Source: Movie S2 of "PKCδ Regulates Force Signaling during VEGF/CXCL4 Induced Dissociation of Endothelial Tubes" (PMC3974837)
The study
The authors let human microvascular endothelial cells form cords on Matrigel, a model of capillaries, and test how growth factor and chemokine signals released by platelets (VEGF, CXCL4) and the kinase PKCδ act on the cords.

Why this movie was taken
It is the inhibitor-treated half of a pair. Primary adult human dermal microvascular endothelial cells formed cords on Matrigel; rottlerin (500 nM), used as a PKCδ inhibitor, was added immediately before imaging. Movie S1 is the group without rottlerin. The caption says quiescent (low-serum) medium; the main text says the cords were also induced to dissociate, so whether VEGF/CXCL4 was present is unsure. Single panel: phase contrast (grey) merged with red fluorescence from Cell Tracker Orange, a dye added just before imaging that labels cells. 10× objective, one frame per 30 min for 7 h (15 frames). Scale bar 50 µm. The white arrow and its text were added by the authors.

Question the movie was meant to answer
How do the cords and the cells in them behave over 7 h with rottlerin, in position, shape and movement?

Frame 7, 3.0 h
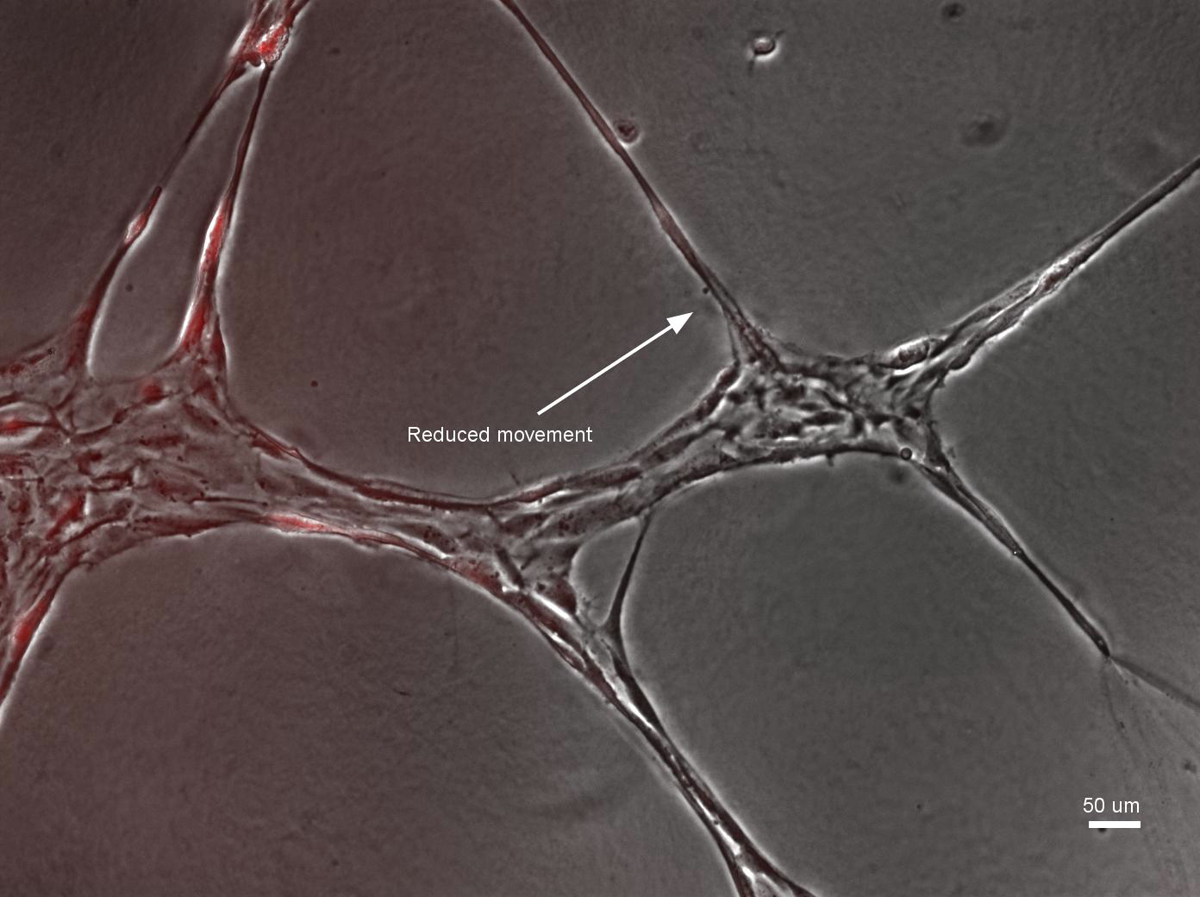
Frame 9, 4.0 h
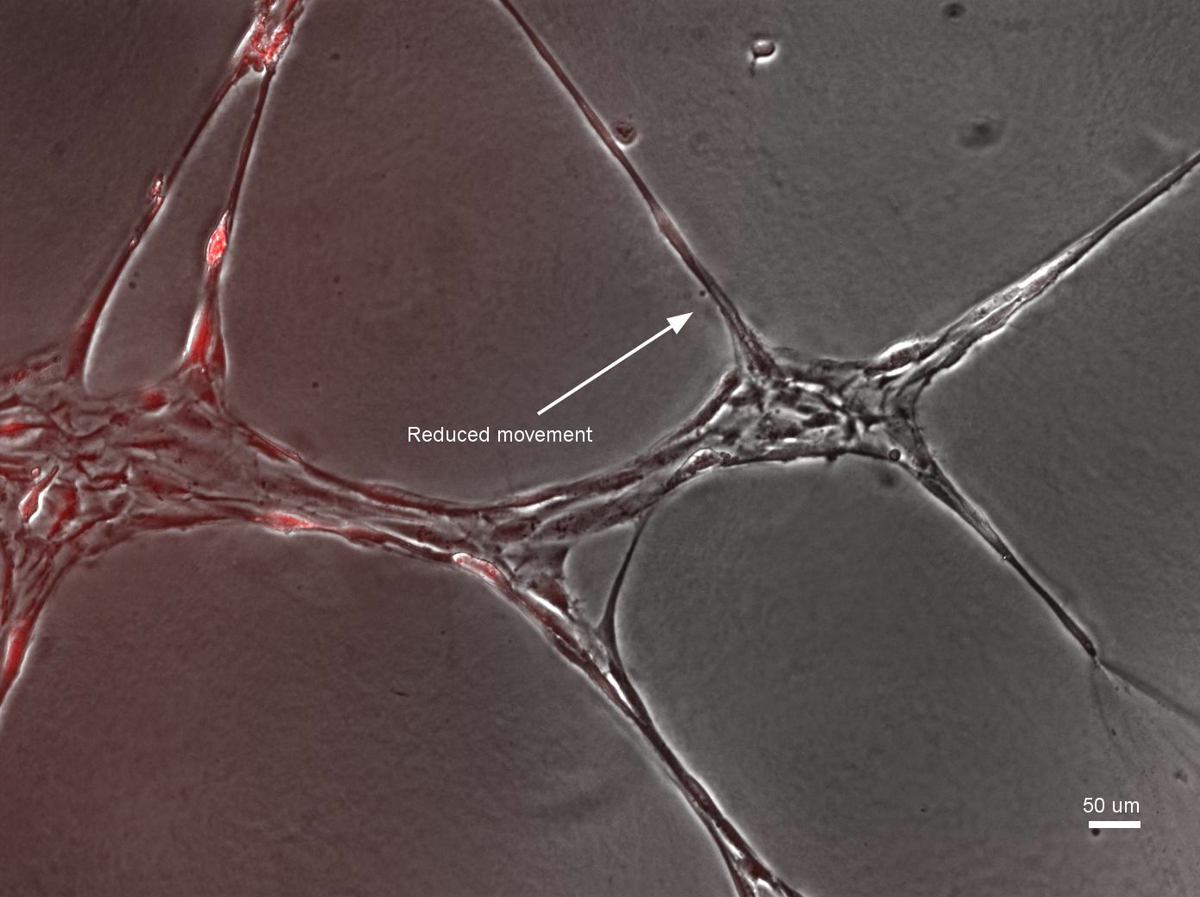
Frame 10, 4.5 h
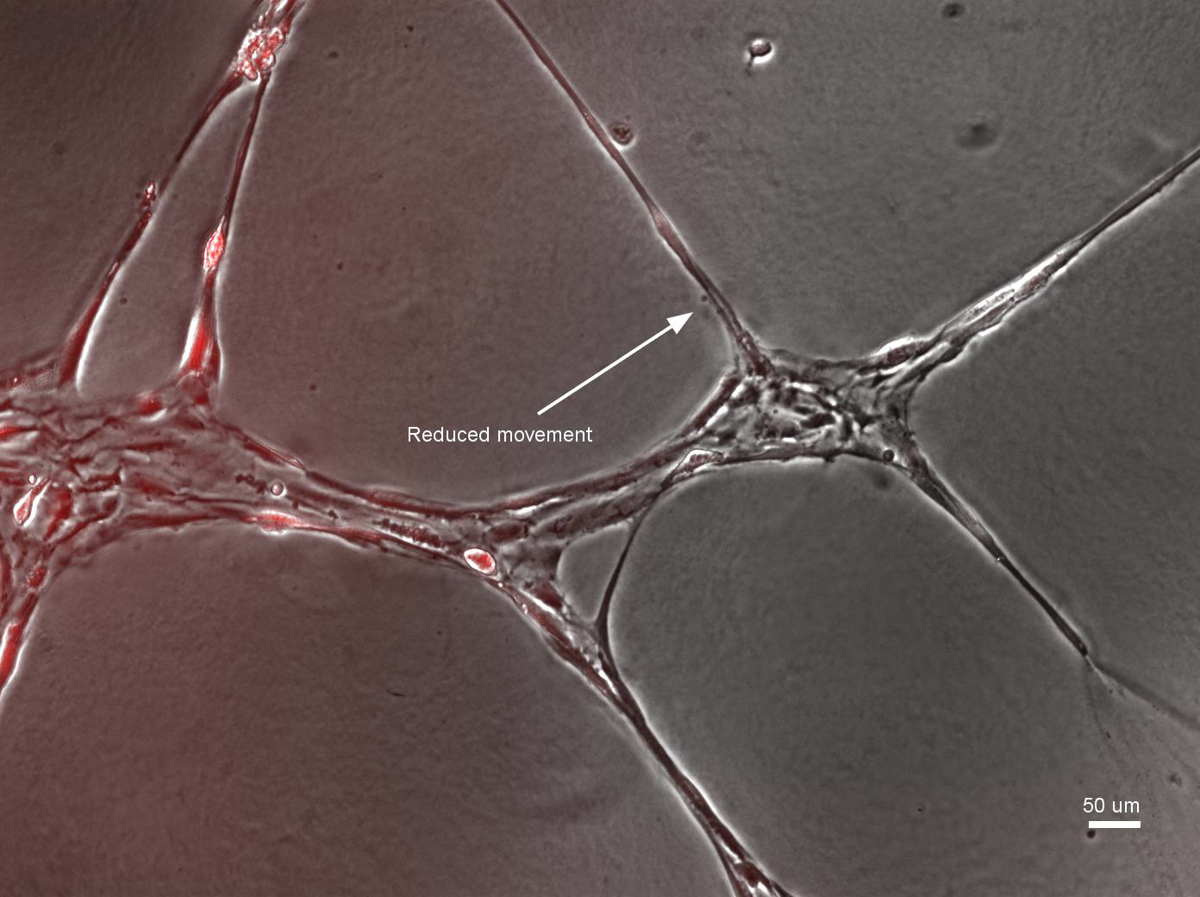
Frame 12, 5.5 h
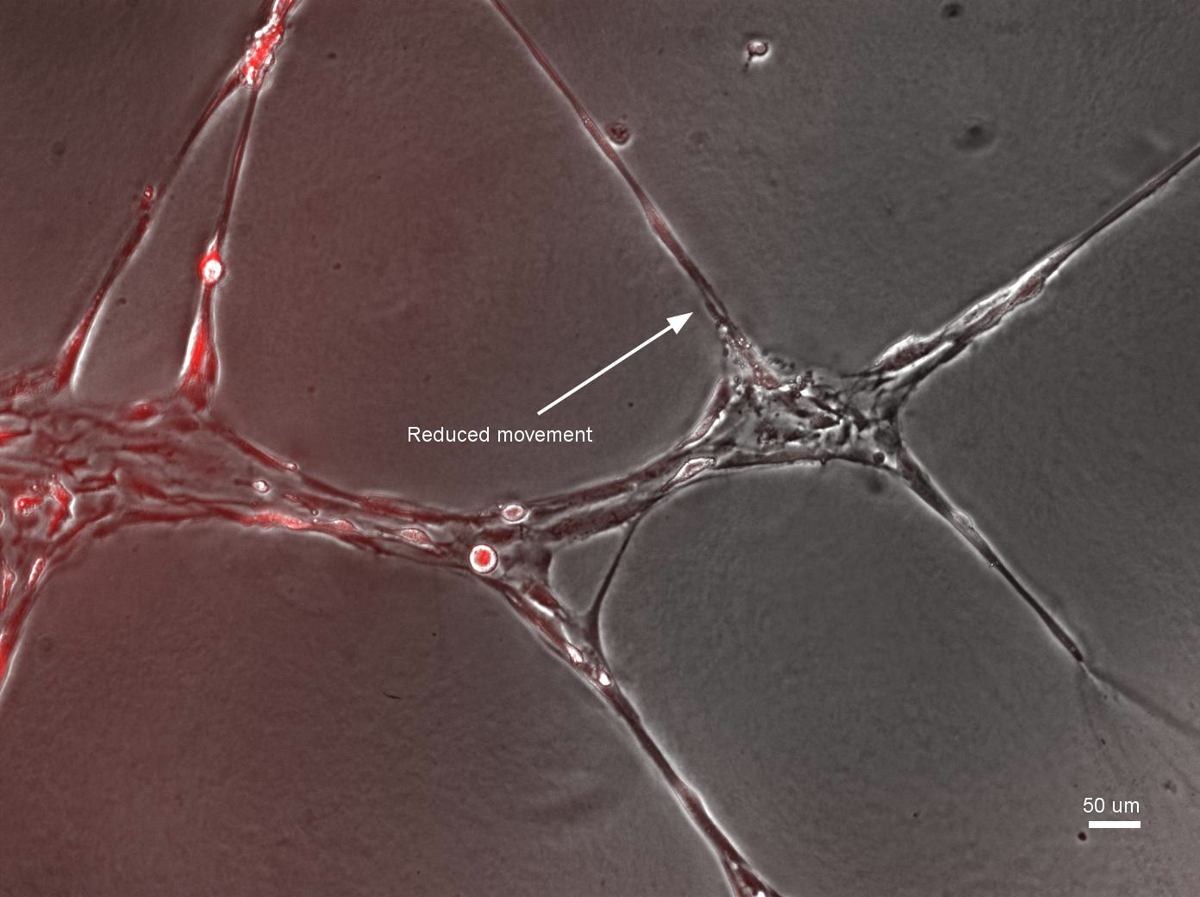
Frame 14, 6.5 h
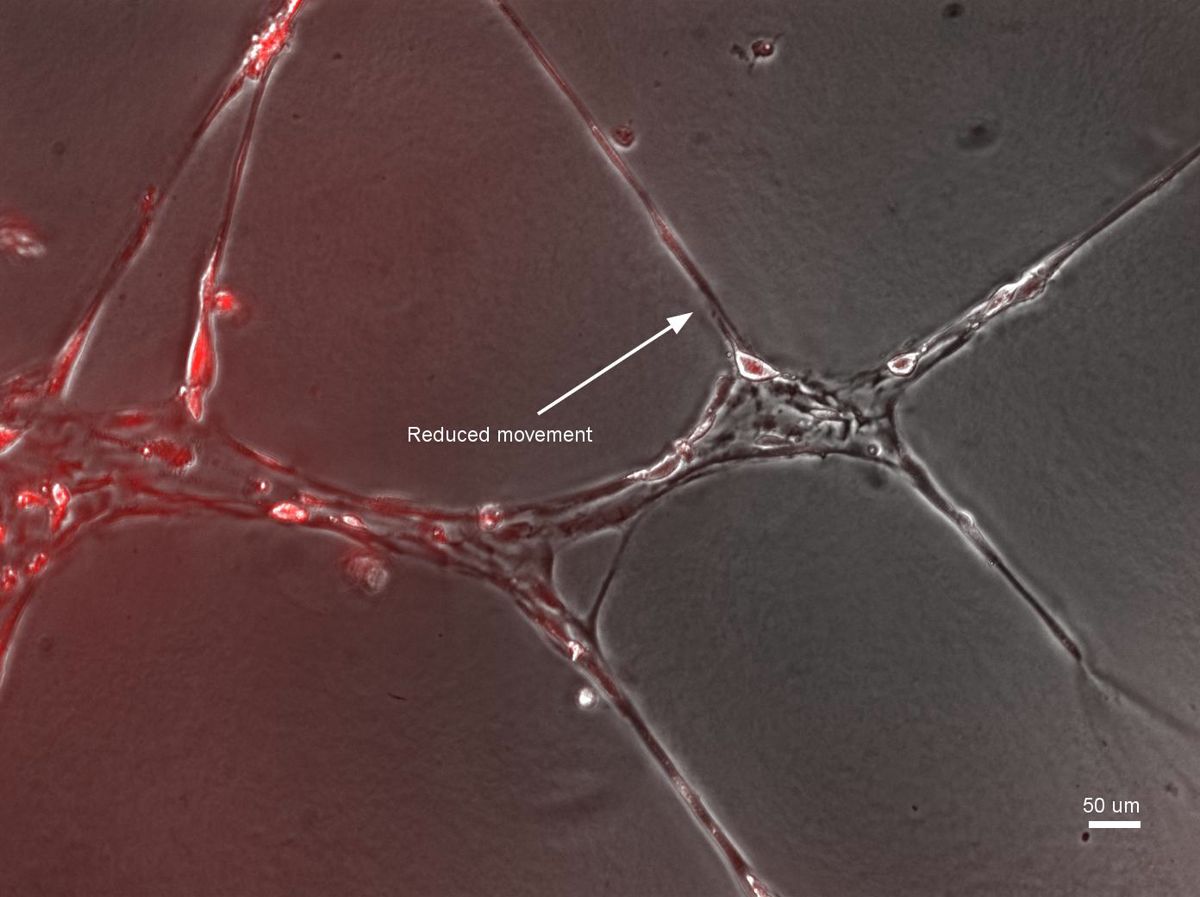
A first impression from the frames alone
Separated cells bleb in the same frame, smooth together, and two of them leave in the same interval. At 3.0 h the cord cell and bridge-margin cells are still spread. At 3.5 h the upper Cell Tracker-labelled cell of the inner paired cord, a cell in the large junction and two cells on the bridge's lower margin are all beaded. By 4.0 h all four are smoother. The cord cell and one bridge cell then take similar paths (compact, then refractile sphere), and both are gone from their places at 6.0 h. Independent stochastic death would not favour such matched timing across the network. A field-wide trigger such as an exposure, a temperature or medium disturbance, or a shared drug or serum clock is one explanation. Chance is another, given only four cells and 30 min sampling. Later collapses are more scattered in time.

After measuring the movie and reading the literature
First four dying cells bubble together
In one film of a lab-grown capillary network given the drug rottlerin, the first four clearly bubbling cells (4 of about 22 scored) do so in the same 30-minute picture, but later pictures show groups as large, so this looks like the start of a general wave of cell death and not proof that cells act in step.

What cannot be tested comes first. No death marker was imaged, sampling is every 30 min, and there is one field per condition, so apoptosis, true simultaneity and cause are inferences.

The first reader's description holds. All 4 named cells (a labelled cord cell, two on the bridge's lower margin and one in the large left junction) are unbeaded in frame 7, beaded in frame 8 and smoother in frame 9. They lie up to about 520 µm apart. Two of the four round into bright spheres and both have left by frame 13. A fifth cell, on the outer cord, bulges already at frame 7, beads at frame 8 and then breaks up. Neighbours stay sharp and there is no focus or stage jump, so this is not an imaging artefact, though background at the upper right brightens at frame 8.

The rest of the movie weakens the reading. By eye, new beading in frames 8 to 15 counts 4, 0, 3, 5, 1, 5, 2 and 2, about 22 in all. An automated count failed its control, so these numbers are subjective. They fit a constant rate once the wave begins (dispersion p=0.32), and frame 8 is only the first group, not the largest. Of 17 later or early cells I could follow, 13 bead for about one frame, so smoothing together is not separate evidence.

Some measurements go the other way. Under a gradually rising hazard a first batch of four or more has a probability of 0.017 to 0.084, and less if the empty next frame or the fifth cell is counted. In Movie S1, without rottlerin, 8 of 12 hand-picked cells start in frames 6 and 7. Both suggest an abrupt common onset; neither shows that cells influence each other.

S1 blebs earlier, so rottlerin is not needed. Its stage shifts correlate with this movie's, a hint of one run; if so, a chamber-wide jolt at 3.0-3.5 h is unlikely, as none of the 12 picked S1 cells starts then.

My conclusion: a delayed, apoptosis-like wave in stressed cords, coarsely sampled. The paper plots only cord motion. The nearest opened paper describes ROCK1- and myosin-driven apoptotic blebbing; only this description is new.

A side lead: blebbing seems shorter with rottlerin (13 of 17 cells about one frame) than without (about 10 of 12 cells two or more), in line with less phosphorylated myosin light chain in Figure 2d. One field each cannot establish it. Imaging every 1-2 min with a caspase reporter, in several wells, would test both points.

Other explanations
1) A discrete stage-wide trigger (exposure, temperature, movement) at 3.0-3.5 h: about 10%. Against: no large stage or focus jump at frame 8. S1 and S2 stage shifts correlate (0.72 and 0.66; permutation p<0.001), hinting at one run, and S1's wave came at frames 4-7 with 0 of 12 picked cells starting at frame 8. Weakness: the two S1 background regions do not always agree, and permutation ignores drift autocorrelation. For: the upper-right brightness step at frame 8; a trigger local to this well is not excluded.
2) A shared drug, serum or dye clock with abrupt hazard onset: a form of the best explanation, about 40% within it. S1 shows that rottlerin is not needed for blebbing.
3) Cell-to-cell coupling by tension or a diffusible signal: about 5%. The four cells are up to about 520 µm apart and no ordered spread was seen, but at 30 min it could be missed.
4) Lineage-linked timing: about 3%. Sister cells can die at correlated times (PMC6303304); lineage is unknown here.
5) Focus or display artefact: about 2%. Neighbours in the same crops stay sharp and unbeaded.
6) Reversible, mitotic or migration-type blebbing: about 5%. Followed cells shrink, become refractile, detach or fragment; no division seen.

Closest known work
Nearest: PMC8087448 (opened at passages). Same: apoptotic contraction and blebbing, driven by caspase-cleaved ROCK1 and MLC phosphorylation. Differs: mouse fibroblasts, TNF plus cycloheximide, no rottlerin, no network timing.
PMC3974837 (opened, source): same movies, only cord motion measured.
PMC4956111 (opened at passages): rottlerin (10 µM, 20-fold higher) lowers thrombin-induced MLC phosphorylation in lung endothelium; no death or blebbing.
PMC6303304 (opened at passages): correlated time to death in sister leukaemia cells; lineage-based, other system.
PMC10329692, PMC7339229 and PMC6414319: search openings only.
Left as new: only the description of a delayed blebbing wave in these two movies and its first batch of four; no general mechanism. No paper on synchronous blebbing in endothelial cords turned up in seven searches, which covers only titles and abstracts of open papers.

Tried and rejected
Automated bead-texture onset map: missed A-C and was dominated by motion, so its counts were dropped. Focus or stage jump at frame 8: none. Overdispersion of onsets over frames 8-15: not significant. Shared onset in S1 at frame 8: 0 of 12 picked cells. S3/S4 as controls: wrong cell line and duration. Not run: blinded rescoring, a full S1 count, and a dye-brightness against onset test; the call budget is used up.

